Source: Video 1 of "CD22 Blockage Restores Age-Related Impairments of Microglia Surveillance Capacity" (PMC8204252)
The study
The authors use two-photon microscopy to film microglia, the resident immune cells of the brain, in acute 300 µm coronal brain slices freshly cut with a vibratome from male CX3CR1-GFP reporter mice. They measure cell shape and process movement, compare adult with aged mice, and test an antibody that blocks CD22.

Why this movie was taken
It is part of the characterisation of the slice preparation. The study's measurements are made more than 80 µm deep; this recording is labelled "slice surface", the region next to the cut. GFP (shown in white on black) marks microglia; excitation is 850 nm. It is a single panel with a clock printed top left, running from 0 to 27 min in 10 frames, about 3 min apart if evenly spaced. Scale bar 20 µm. No drug or antibody is mentioned for this movie. The age of the mouse is not given, nor whether each frame is a single plane or a projection of a stack.

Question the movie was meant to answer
What do microglia at the surface of a freshly cut slice look like, and how do the cells and their processes behave over time?

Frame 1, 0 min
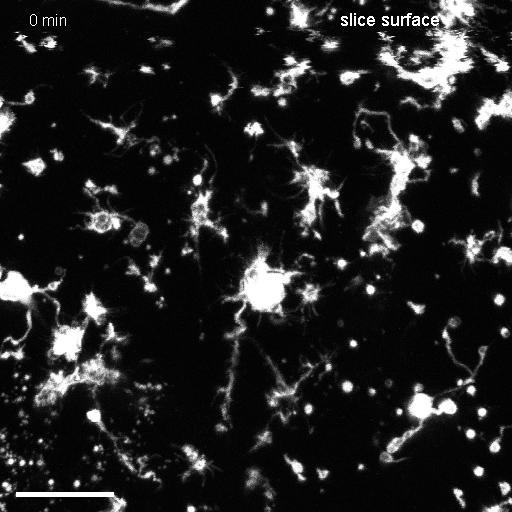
Microglia, the brain's resident immune cells, fill this field beside the vibratome cut. CX3CR1-driven GFP fills their cytoplasm, outlining cell bodies and processes, though it could also mark a few other myeloid cells such as perivascular macrophages. In intact brain, microglia keep a small soma and a branched arbor in its own territory, whose tips constantly extend and retract to survey the tissue. They sense ATP from damaged cells largely through P2Y12 and steer processes toward it. Cutting severs arbors and spills ATP, potassium and debris, so the movie asks how cells behave right at the injury.

They already look far from surveillant. Few have an even, branched arbor: one has a bright, compact body about 9 µm across with short spikes and one long, crooked process, and others carry beaded processes ending in bulbs. Some bear broad, ruffled sheets or hair-like filopodia, suggesting actin-driven remodelling in living cells. GFP-filled spheres of roughly 1–3 µm and isolated fragments lie between them, probably pieces of cut or dying microglia, though some could be live processes crossing the imaged plane. Ring-like profiles with dim centres could be phagocytic cups or vacuoles. Only motion can separate active cells from remnants.

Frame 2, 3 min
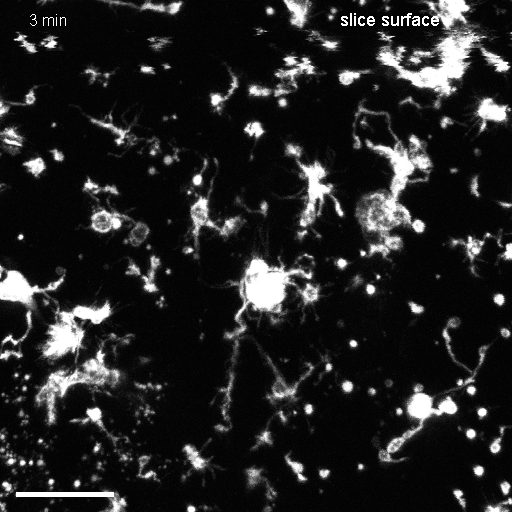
Motion now separates two populations: some microglia are rapidly rebuilding their actin-supported edges, while many rounded bodies and spheres barely change. In the cluster near the debris-rich area, one compact cell opens into a spiky, ruffled fan and its neighbour stretches into a band about 8 µm long. Elsewhere a ruffled sheet gives way to a rounded, mottled profile about 11 µm across, perhaps a lamella folding around material or a vacuole swelling. The inert spheres beside these cells hold their place and brightness, so the tissue did not simply shift out of focus.

Remodelling includes withdrawal. The cell around a persistent 4–5 µm ring loses most of its spikes, and a neighbour smooths its body while one process broadens into a sheet at its tip. Near the upper debris, a two-armed cell gathers into a compact body fringed with filopodia. Somata mostly stay put, so this is mainly local protrusion and retraction rather than migration. ATP and debris from the cut probably drive it, through Rac-dependent ruffling, but the frames show no common target. The static spheres and the beaded, round-bodied cell fit remnants or badly injured cells.

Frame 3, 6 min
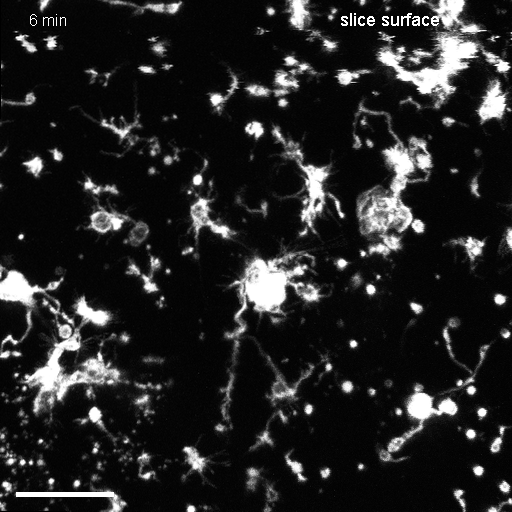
At least one microglial cell now translocates instead of only reshaping its edge. In the cluster near the debris, the cell that had opened into a spiky fan shifts most of its GFP-filled cytoplasm about 8 µm in 3 min, up against the neighbouring sheet-like cell. It leaves a stalk ending in a cup fringed with fine filopodia. This corrects my earlier view of purely local remodelling, although without a nuclear marker it could be cytoplasm streaming into a new lobe. Actomyosin contraction behind a new protrusion probably drives it. A ring about 3 µm wide now lies beside the cup; it could be a fragment being engulfed or the swollen tip of an adjacent beaded process.

The central cell keeps its round body in place while throwing out long filopodia and folded sheets on one side. The large mottled profile shows clearer internal folds, favouring ruffling or vacuoles over focal shift alone. The beaded cell and most spheres remain inert.

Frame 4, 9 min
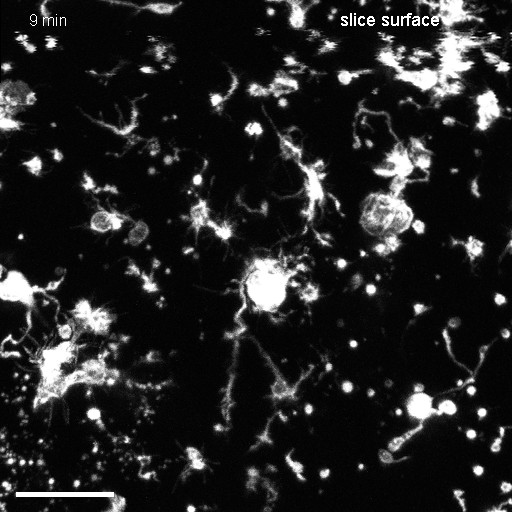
The active microglia now withdraw as quickly as they protrude, a fast turnover of actin without lasting direction. The central cell keeps its round body but loses its longest filopodia and curls its folded sheets back into a shorter fringe within 3 min, while a thin process reaches out from the opposite flank. In the debris-side cluster, the stalk and its cup retract into a compact, filopodia-edged mass, while the compact neighbour opens into a ruffled lobe. The 3 µm ring stays where it was, outside any cup, which weakens engulfment and favours a swollen process tip. The spiky cell above the central one narrows and extends thin processes at both ends, a polarised shape that could precede migration.

The mottled profile keeps its width of about 11 µm but takes on a smoother, wrinkled spherical outline, and the body joined to it pushes out a 4 µm blade. Probably its membrane is ballooning or vacuolating, perhaps through osmotic stress. A similar sphere appears at the field edge behind a bulb-tipped process; it could have swelled or moved in from the cell at that edge, but the unchanged process beside it argues against refocusing. The beaded cell stays inert.

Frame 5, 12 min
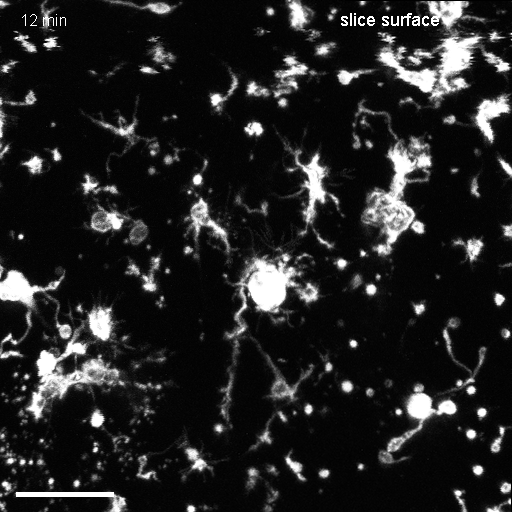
The large mottled sphere proves to be a reversible, mobile membrane structure. Within 3 min its smooth outline breaks into two deeply folded lobes, while the joined microglial body withdraws its 4 µm blade and thickens the neck between them. This weakens my osmotic-ballooning idea and favours large actin-driven ruffles, perhaps closing into macropinosomes, though no uptake is visible. The similar sphere at the field edge has gone, leaving the bulb-tipped process. That process and the inert spheres look unchanged, so the structure probably collapsed or moved out of the field.

The spiky cell above the central one loses its long upper extension and branches into several short processes without moving its body, so its polarised shape did not lead to migration. Its smaller neighbour replaces a spiky fan with a slender process about 6 µm long, and the central cell regrows hair-fine filopodia. In the debris-side cluster, the fused mass resolves into a rounded lobe and a branched arm. Most spheres and the beaded cell's body stay inert.

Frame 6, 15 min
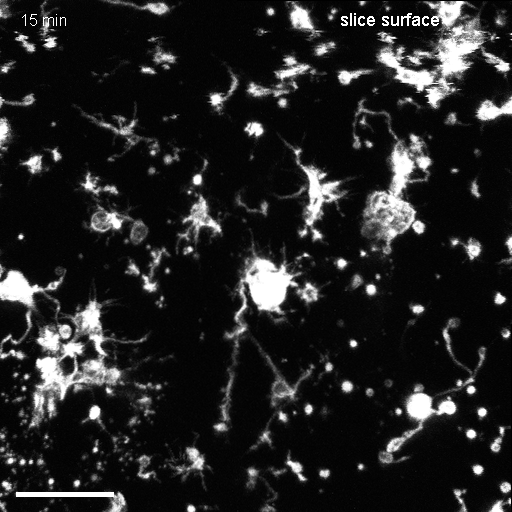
The microglia in the debris-side cluster are now spreading and reaching in several directions. The compact, spiky lobe flattens, sends a thick arm back into the cluster and extends a thin process about 9 µm long into open tissue. On the debris side, a blunt edge splits into parallel fingers several micrometres long. A new lobe and a curved arm now lie around the 3 µm bulb, which still hangs from its neighbour's process. That supports a swollen process tip, but revises my view that nothing was cupping it: the arm could be an early phagocytic cup, or just pass at another depth. No uptake is visible.

The two folded lobes of the mottled structure round up again into one sphere, about 10 µm wide, so it probably cycles between ruffling and rounding. The spiky cell above the central one shortens its lower process and fans spikes sideways, while its smaller neighbour swaps its slender process for short arms. The central cell loses its finest filopodia. The beaded cell remains inert.

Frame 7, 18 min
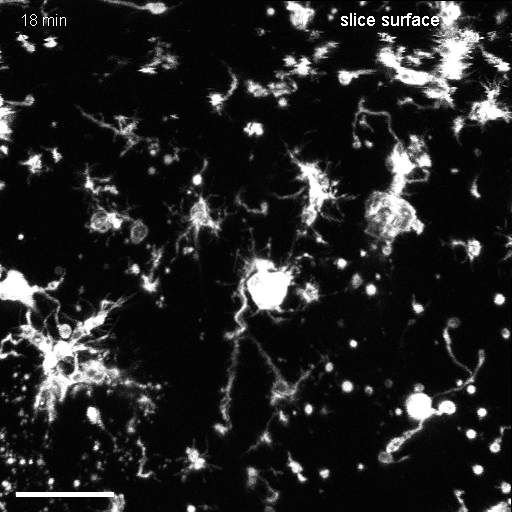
The microglia in the debris-side cluster shift from compact lobes to a radiating, branched form, the largest reorganisation there so far. The spiky lobe stretches within 3 min into an arm roughly 15 µm long, ending in fine filopodia, while its thin 9 µm process is lost or absorbed into shorter side branches. A second arm extends the opposite way, close to the neighbour's process, and both converge on a bright hub. This probably reflects actin-driven extension with cytoplasm streaming into it; without a nuclear marker, migration is unproven. The 3 µm bulb stays put while the material curving round it opens away, so I withdraw the phagocytic-cup reading.

Near the upper debris, a smooth, blunt body becomes a spiky cell with a fan of filopodia, so a rounded shape does not by itself mean a cell is dead. The spiky cell above the central one broadens and frays along its edge. The mottled sphere keeps its rounded outline, about 10 µm wide, while the folds inside it rearrange, so its membrane stays active without a change of overall shape. The beaded cell and most spheres stay inert.

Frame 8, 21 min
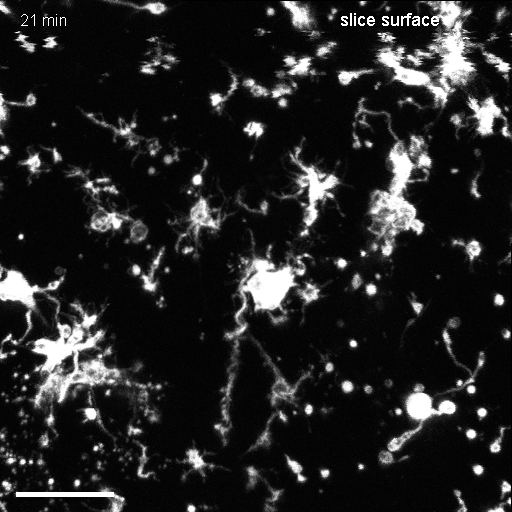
The active microglia pull their long, fine protrusions back into fewer, thicker branches, so reach gained over 3 min is again not kept. In the debris-side cluster, the 15 µm arm loses its outer 5 µm or so and the bright hub gathers into a compact mass with short, stout arms. The main mass now lies about 4 µm farther from the debris than at 15 min, back near its 3 min position. The curved strand linking the hub to the neighbouring sheet persists, bounding a small dark gap. This favours cytoplasm shuttling between protrusions over sustained migration.

The spiky cell above the central one replaces its frayed edge with distinct branches. Near the upper debris, the fan of filopodia collapses into blunt lobes. Probably actin is being rebuilt from loose filopodial bundles into broader arms. The central cell's body, round until now, turns angular and loses much of its fringe, so its cortex is deformable even though the cell stays put; meanwhile the far tip of its long, crooked process begins to extend. The mottled structure narrows from about 10 to 9 µm and its edge breaks into separate folds. The beaded cell and most spheres remain inert.

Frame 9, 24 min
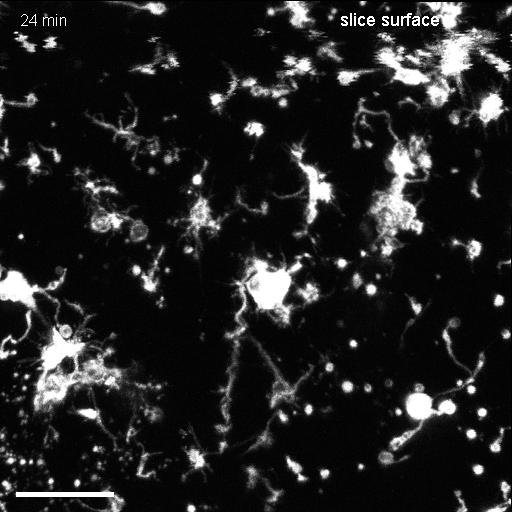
The active microglia retract most of their stout branches this interval. In the debris-side cluster the hub loses its arms facing open tissue and draws into an angular body fringed with hair-fine filopodia without moving its centre, while the adjoining sheet thickens into a bright, folded lobe on the debris side. Probably actomyosin contraction gathers the hub as cytoplasm flows into that ruffling edge, though cell overlap hides whose edge it is. The roughly 3 µm bulb stays put as the branches around it withdraw, further evidence against engulfment.

The spiky cell above the central one sheds most side branches and becomes a narrow bar with one long process, while the spiky cell near the upper debris rounds up with fine filopodia. Retraction is not universal: a small cell at the lower edge sends out a thin process, the tip of the central cell's crooked process advances further, and a ruffled sheet begins to spread from the central soma. Below the cluster, a rounded body about 3 µm wide stretches into a spindle about 4 µm long, so not every sphere is an inert remnant. The beaded cell's body remains unchanged.

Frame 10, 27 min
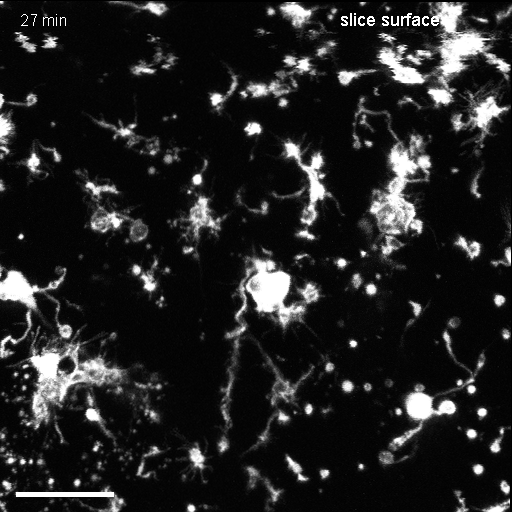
The active microglia keep remodelling to the end. Near the upper debris, the rounded cell becomes angular and throws out a dense brush of filopodia up to about 6 µm long, probably through rapid actin polymerisation. The central cell's new ruffled sheet spreads further and sprouts filopodia. The spiky cell above it gathers its cytoplasm into knobs and a ring-like lower lobe, while the mottled structure partly rounds again, now about 9 µm wide instead of the 11–12 µm it reached at 6 min.

In the debris-side cluster, the hub shifts about 4 µm toward the debris, trailing fine filopodia. This exposes the 3 µm bulb at the end of its neighbour's process, supporting a swollen tip. GFP-filled arms still bound the dark gap, about 3 µm wide, that has been closed off since 15 min; it could hold unlabelled material or be merely space between branches. The small spindle below rounds up again, so its stretching was reversible.

The beaded cell's body moved less than 1 µm over 27 min, with only slight changes at its fine branch tips. Surface microglia are thus a mixture of inert, probably damaged cells and fragments, and vigorously moving cells lacking the even arbor of surveillance.

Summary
Microglia carry ATP receptors and a fast actin cytoskeleton, which let them survey tissue and respond to damage. Beside this cut, CX3CR1-GFP showed cells already abnormal at 0 min: compact, spiky, ruffled or beaded, among GFP-filled spheres. From 3 min, active cells repeatedly built and withdrew filopodia, sheets and branches within single 3 min intervals. In the debris-side cluster, cytoplasm moved about 8 µm toward the debris by 6 min, extended a 15 µm arm at 18 min, drew back near its starting position by 21 min and shifted about 4 µm toward the debris again by 27 min. A mottled membrane structure spread to 11–12 µm at 6 min, broke into lobes at 12 min, rounded at 15–18 min, then became irregular and shrank to about 9 µm. The central soma stayed put but became angular at 21 min and spread a new sheet from 24 min. The beaded cell's body moved less than 1 µm, with slight, perhaps passive, changes in its branch tips. Injury signals probably drive the active cells: in other acute slices, cutting raises extracellular ATP, and focal ATP events recruit processes within 1–3 min [PMC11208608]. Nothing here measures ATP, and lasting migration was not established.

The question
The movie answers clearly for appearance and behaviour in this field, but only partly for their causes. At 0 min, surface microglia lack even, surveillant arbors and lie among isolated spheres and fragments. Comparing 0, 6, 15, 21 and 27 min shows a mixture: some cells remodel vigorously, with mostly fixed somata, and others remain nearly inert. Inert spheres keep their position and brightness, so a general focal change cannot explain the remodelling. Protrusions rarely persist, and the debris-side cluster shows the largest cytoplasmic displacement, out, back and out again. The study's companion recording at −80 µm, also 27 min long, shows evenly branched arbors whose tips turn over, so the surface state differs with depth. Those are different fields, age is not given for this one, and the comparison does not isolate the cut as the cause. Viability, engulfment and migration remain unproven without death, cargo or nuclear markers.

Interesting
1. The mottled structure changes between rounded and lobed forms (9, 12, 15 min) and then shrinks by about a quarter in area from 6 to 27 min. It could be ruffling linked to macropinocytosis; regular cycling is not shown. Confidence is high for reversible folding and low for uptake. Fluorescent dextran, fast z-stacks and PI3K or Rac inhibition would test this.

2. The central cell's long, crooked process keeps its course from 0 to 27 min while the fringe around its soma is repeatedly rebuilt; only its far tip advances, by 3–4 µm between 18 and 24 min. Microtubules may stabilise the shaft while actin drives the fringe and tip. Confidence is high for the contrast, moderate that the process belongs to this cell, and low for the mechanism. Single-cell labelling, a tubulin reporter and nocodazole would test it.

3. Two ring-like profiles, about 4–5 µm wide, persist beside or within a small cell whose spikes change. They could be vacuoles, phagosomes holding unlabelled cargo, or swollen process ends. Confidence is high for persistence and low for identity. Lysosomal, membrane and nuclear dyes with z-stacks would distinguish them.

